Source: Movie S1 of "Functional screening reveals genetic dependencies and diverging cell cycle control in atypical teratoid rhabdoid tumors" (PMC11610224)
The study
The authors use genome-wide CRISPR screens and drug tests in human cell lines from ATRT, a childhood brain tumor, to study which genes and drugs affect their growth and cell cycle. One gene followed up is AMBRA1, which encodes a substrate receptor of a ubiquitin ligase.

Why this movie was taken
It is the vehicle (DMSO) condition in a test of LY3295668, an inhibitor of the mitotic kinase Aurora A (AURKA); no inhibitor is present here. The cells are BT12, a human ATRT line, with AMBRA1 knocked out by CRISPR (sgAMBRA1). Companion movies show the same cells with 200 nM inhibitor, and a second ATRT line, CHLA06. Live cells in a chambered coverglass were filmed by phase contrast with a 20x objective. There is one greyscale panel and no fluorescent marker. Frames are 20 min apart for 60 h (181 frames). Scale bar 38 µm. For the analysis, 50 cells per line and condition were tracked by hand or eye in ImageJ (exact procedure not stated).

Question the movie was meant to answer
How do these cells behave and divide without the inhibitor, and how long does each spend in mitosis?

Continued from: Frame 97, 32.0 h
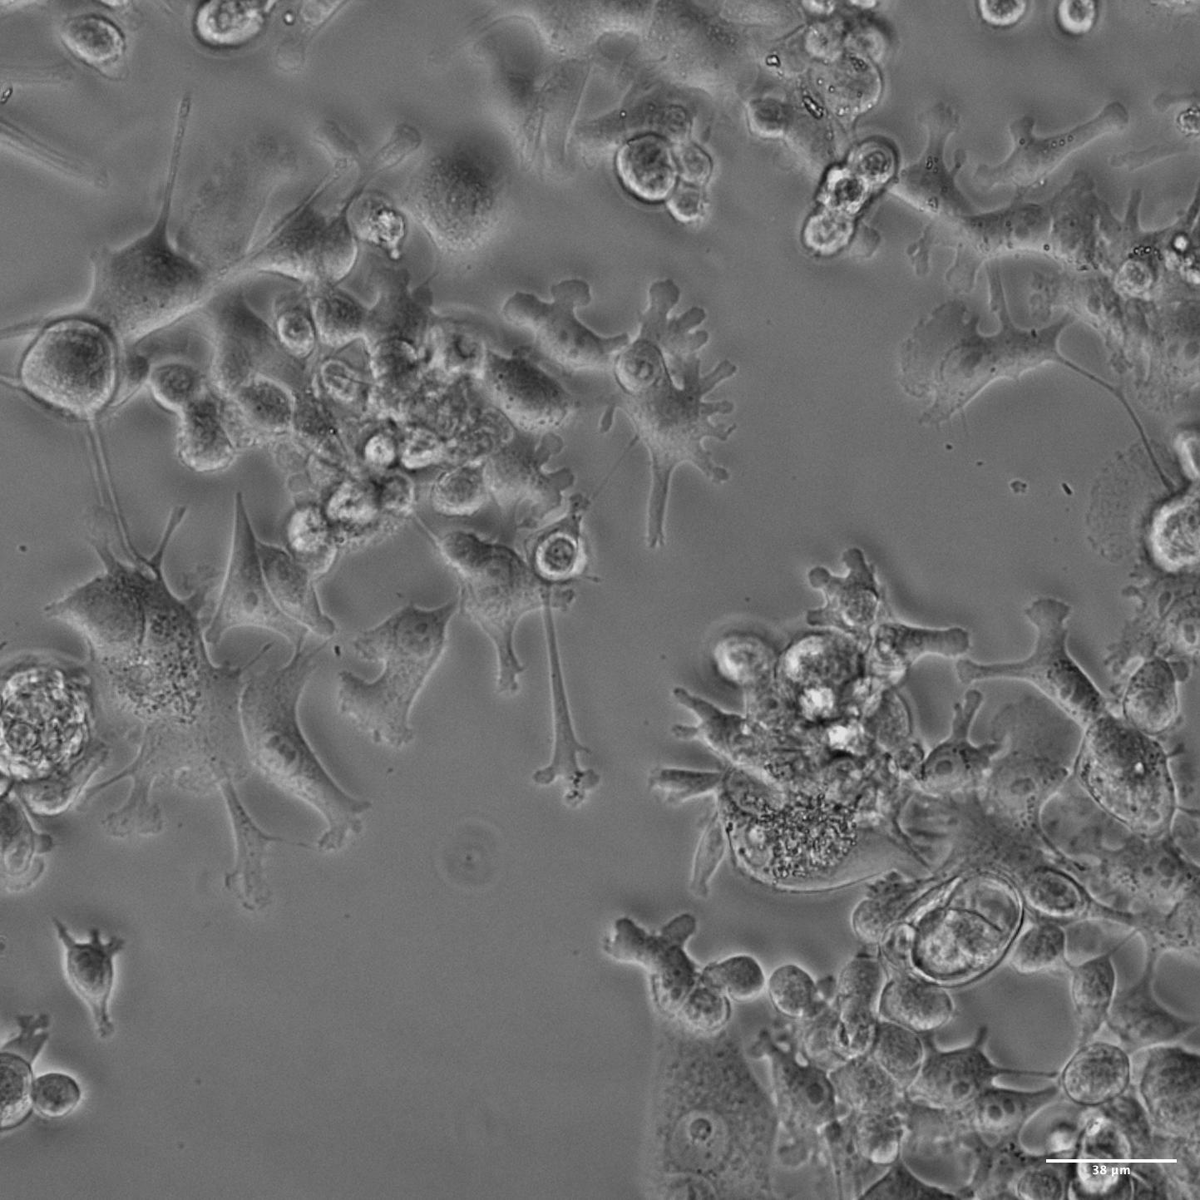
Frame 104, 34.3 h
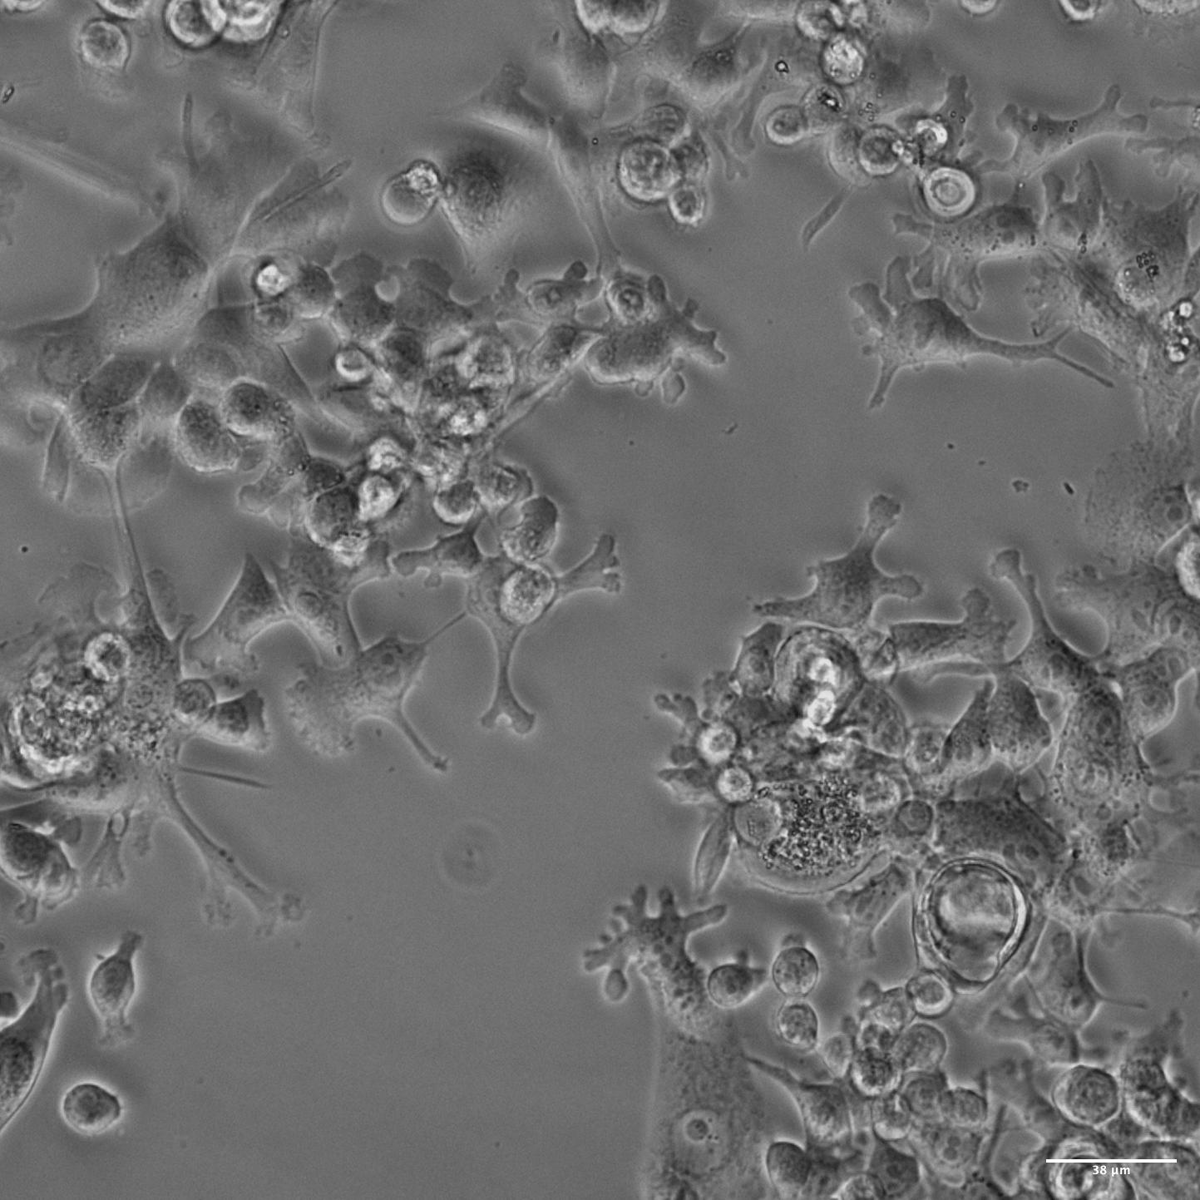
Two more cells complete division. The dome beside the upper colony is already two at 32.3 h, a small sphere and a teardrop touching it, and flattened cells occupy its place by 34.3 h. The elongated cell beside the granular, spread cell is stretched at 32.7 h, a teardrop at 33.0 h and a sphere at 33.3 h; at 33.7 h a waist divides it into two lobes, and by 34.0–34.3 h two short cells lie there. That waist is most simply a cleavage furrow, closing about an hour after the cell was last stretched, in keeping with working Aurora A. Daughters regain adhesions at once.

The many-fingered cell at the colony's tip also pulls in and is round by 32.7 h; a broad flat cell stands there by 34.3 h beside a small refractile body. Because such a body was already present at 31.7 h, I cannot say whether this cell divided.

The enclosed bodies become rounder, with a bright band crossing them from about 33.3 h. It probably continues the earlier partition rather than marking a metaphase plate, since similar compartments persist from before.

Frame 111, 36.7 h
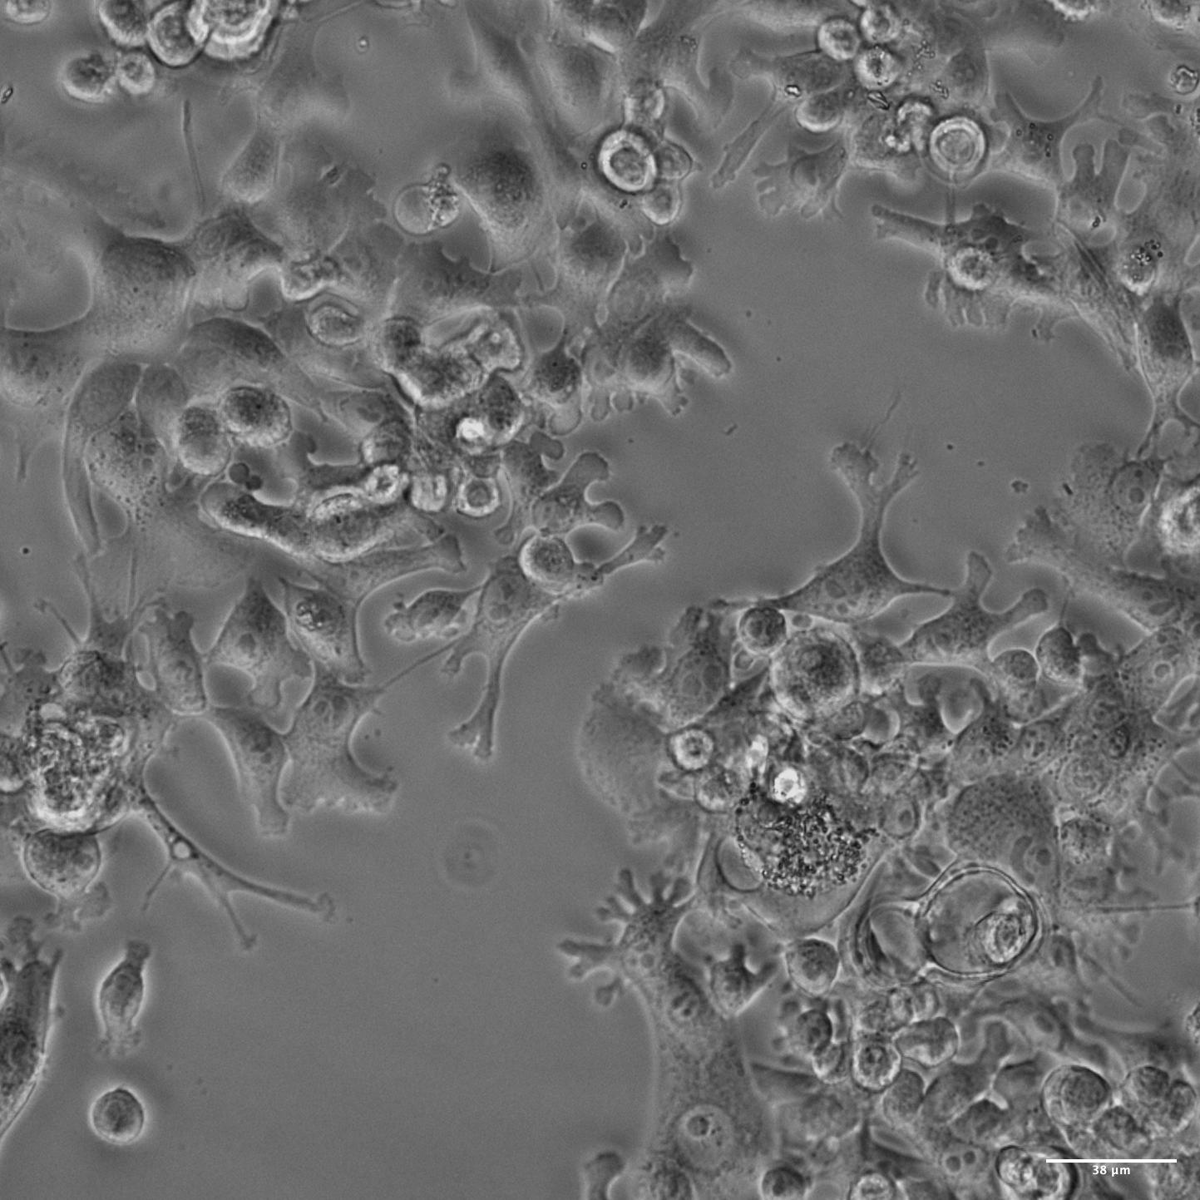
The upper colony is reorganising by adhesion and contraction. Piled, rounded cells in its centre merge from about 36 h into smooth, elongated ridges, one of which stretches along the colony's lower side by 36.7 h. Probably cell-cell adhesion and actomyosin tension align neighbours, though I cannot tell whether each ridge is one cell or several. A rounded pair nearby stays round throughout, which weakly argues against brief mitosis.

The multipolar cell at the right probably divides: still spread at 35.0 h, it is a sphere at 35.3 h, and at 35.7 h a smaller round body lies there joined by a narrow, bright-edged bridge to a second one. One then spreads thin lamellae and the other stays round. Spread neighbours overlap the site, so parentage is likely rather than certain.

In the lower colony, a fan-like lamella replaces short fingers on the outer edge. The enclosed bodies reorganise, with a rounded, off-centre body in a clear space; this favours cell-in-cell structure or vacuole remodelling and corrects my view of a stable partition.

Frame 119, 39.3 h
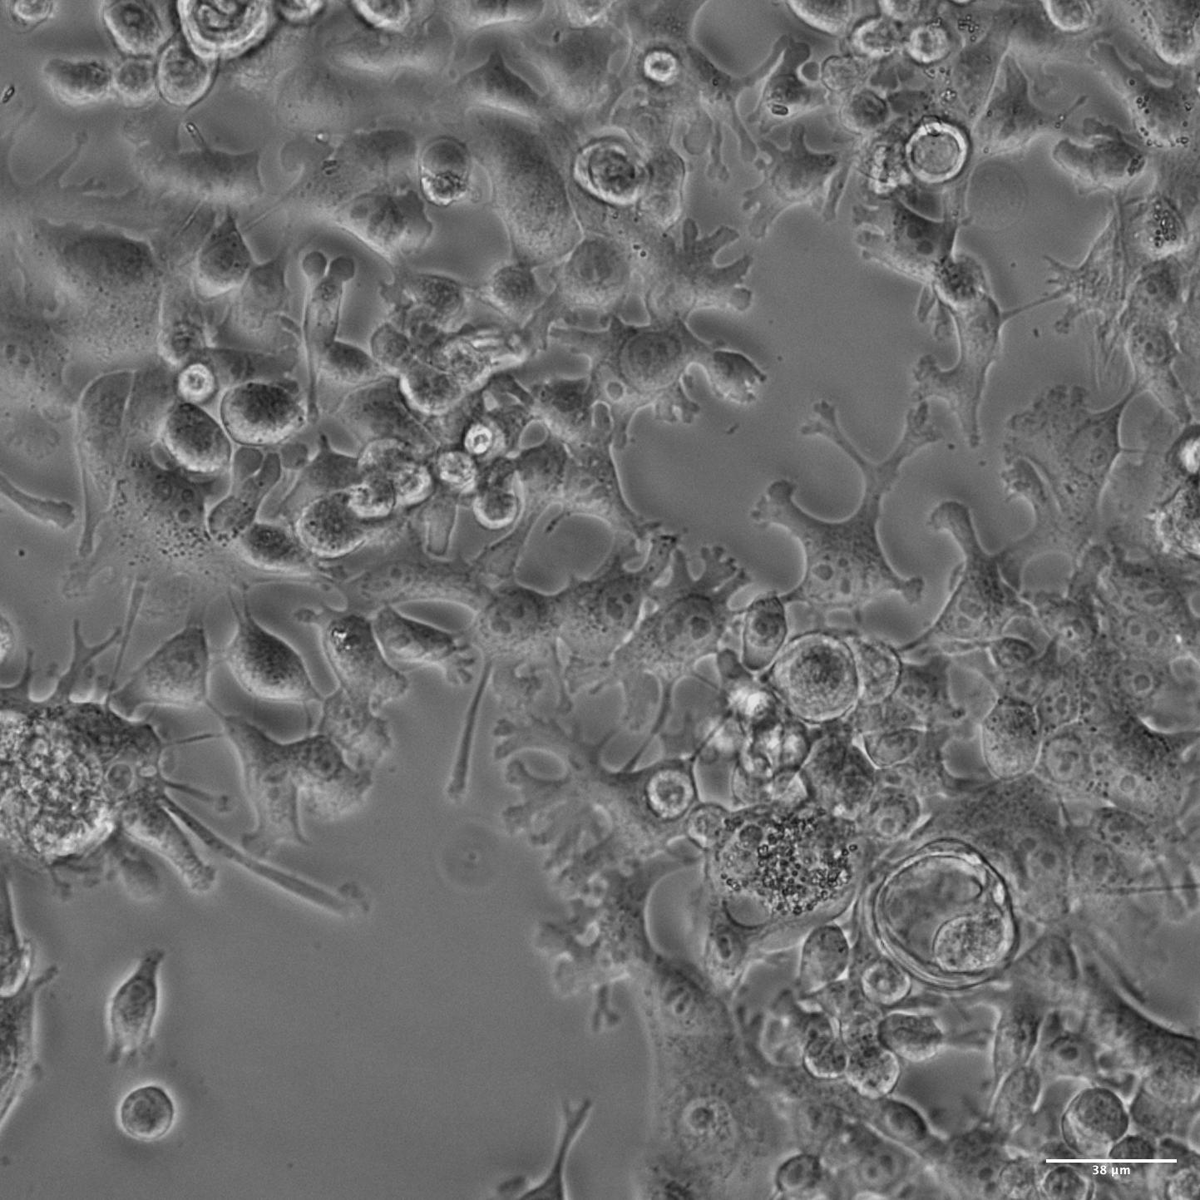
Two spread cells divide in quick succession. Near the right edge, a cell is flat at 36.7 h, a tethered dome at 37.0 h and two touching bodies at 37.3 h; by about 39 h both are spread and show nuclei with nucleoli, so they have returned to interphase. At the upper colony's lower rim, a flat cell with a visible nucleus at 37.3 h is a dome at 37.7 h and two rounded cells at 38.0 h, which flatten by 39 h. Each passes from spread to paired in about 40 min, as expected with working Aurora A.

The upper and lower colonies are joining. Cells at the upper colony's tip crawl across the gap and form a continuous bridge by about 39 h, so traction now carries cells into new contacts as well as dispersing them.

The upper colony's long ridge breaks into distinct rounded cells between 37.7 and 38.3 h, showing it was several aligned cells. The rounded pair there never cleaves. In the lower colony, the enclosed compartment becomes rounder and clearer around a compact body, which suggests fluid accumulation in a vacuole, with or without entosis.

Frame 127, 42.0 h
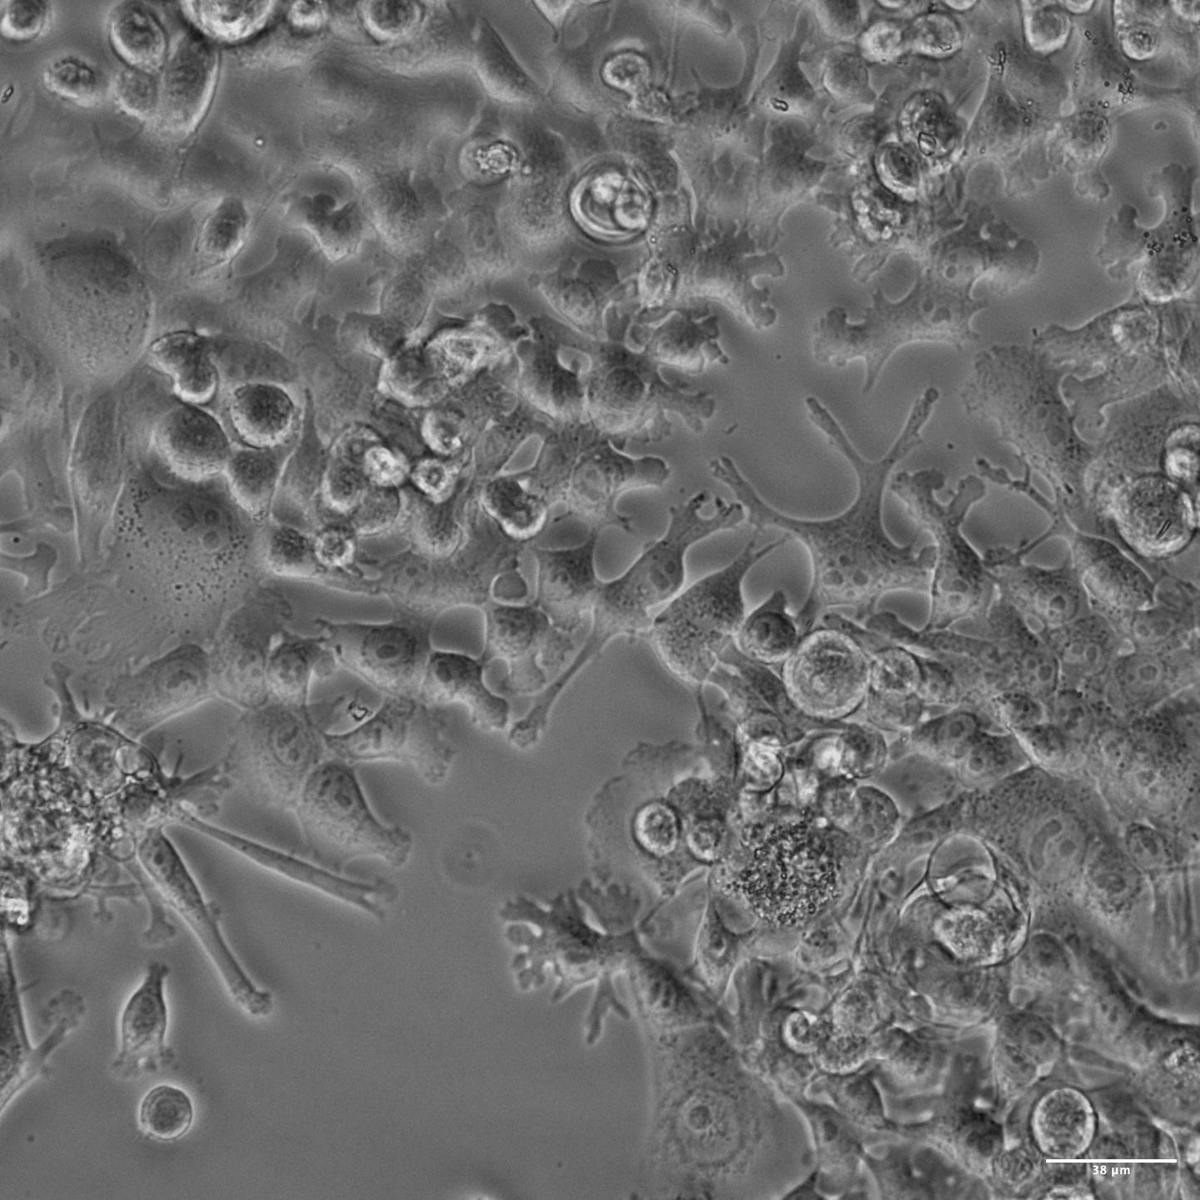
The best division candidate lies on the upper colony's inner side: a broad, thick cell at 40.7 h gives way by 41.0 h to two small rounded cells side by side, and ragged, respreading cells occupy the site by 41.7 h. That speed fits cytokinesis with working Aurora A, though I see no furrow and a neighbour could have rounded instead. The isolated round cell below stays round and uncleaved for the full 2.7 h, which suggests poor attachment or arrest rather than ordinary mitosis.

In the lower colony, the enclosed compartment loses its taut, round outline after about 40.3 h and divides into smaller chambers around a granular body. Fluid probably drained or membranes remodelled, so the swelling noted at 39.3 h was reversible. A rounded cell above now holds several clear-edged bodies, another possible vacuolated or cell-in-cell structure. Nearby, a granular cell balloons a clear bleb, then shrinks, probably dying. Around the gap between colonies, rim cells keep spreading lamellae inward and extending contacts.

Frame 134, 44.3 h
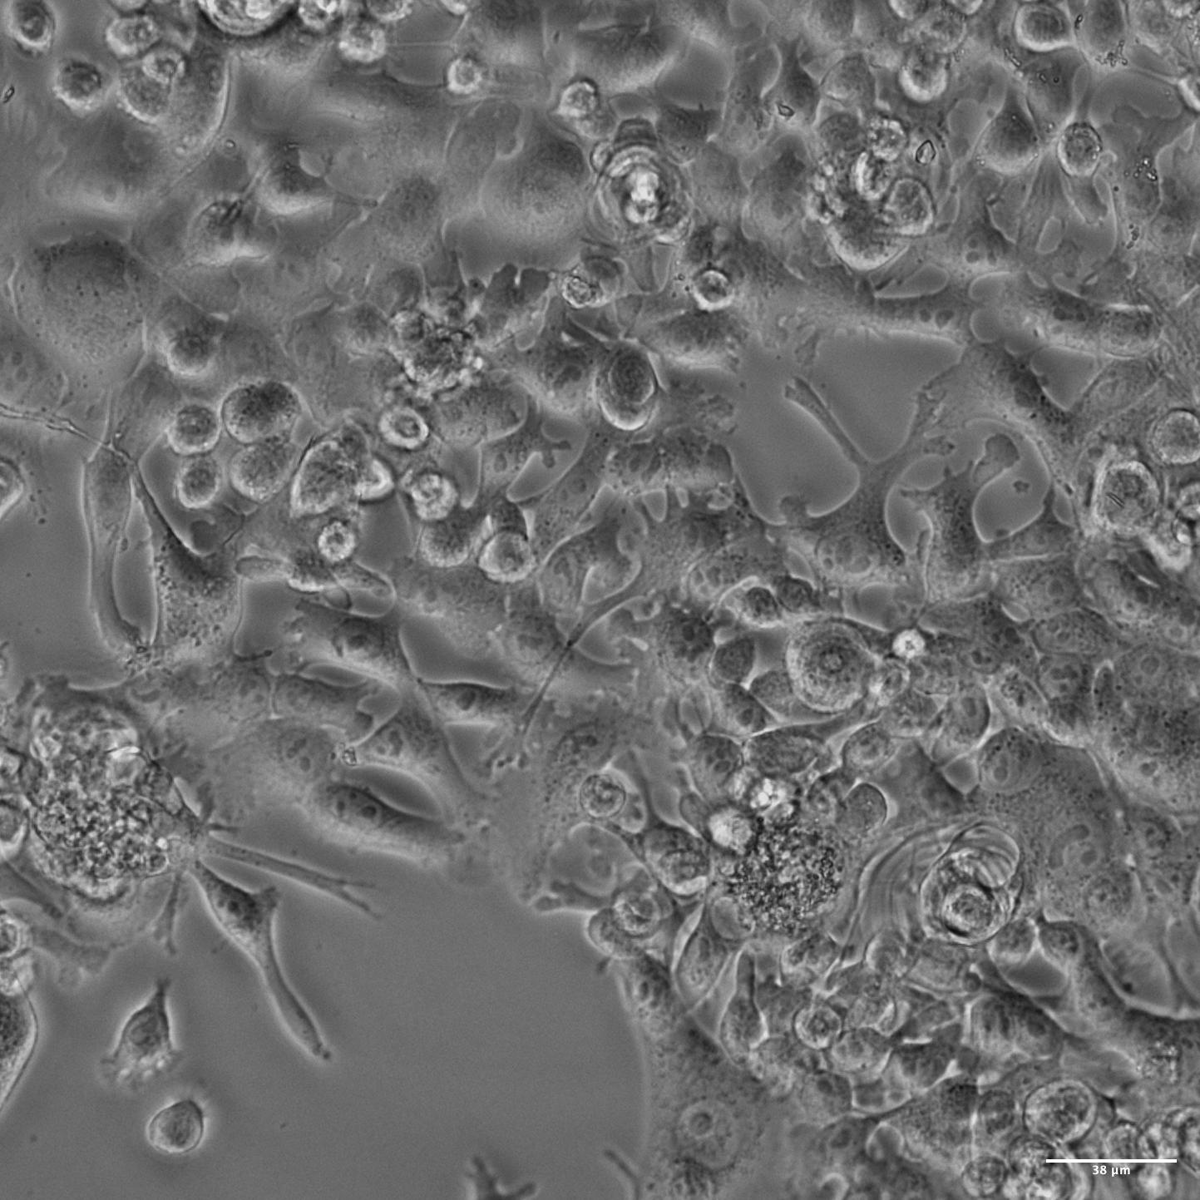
The two colonies are sealing into one sheet. A broad lamella from the lower colony's edge reaches the upper colony's lower rim by about 43.7–44.0 h, with new contacts probably replacing free-edge protrusion. Adhesion is not gained everywhere: the large granular flat cell at the left contracts to a narrow triangle, exposing glass.

Two cells divide. The many-fingered cell on the lower colony's outer edge is spread at 43.7 h and a perfect sphere at 44.0 h; at 44.3 h two smaller bodies lie there. In the upper-left cluster, one large rounded cell at 43.0 h is two touching, equal spheres at 43.3 h, which then drift apart. It belonged to the pair that had stayed thick and rounded for hours, so long rounding beforehand does not exclude a later division.

The refractile central cell breaks into bleb-like bodies by 44.3 h, probably apoptosis. The vacuolated cell's clear-edged bodies collapse into condensed material, suggesting degraded or dying contents. The isolated round cell develops a corner and begins respreading uncleaved, favouring slow attachment over lasting arrest.

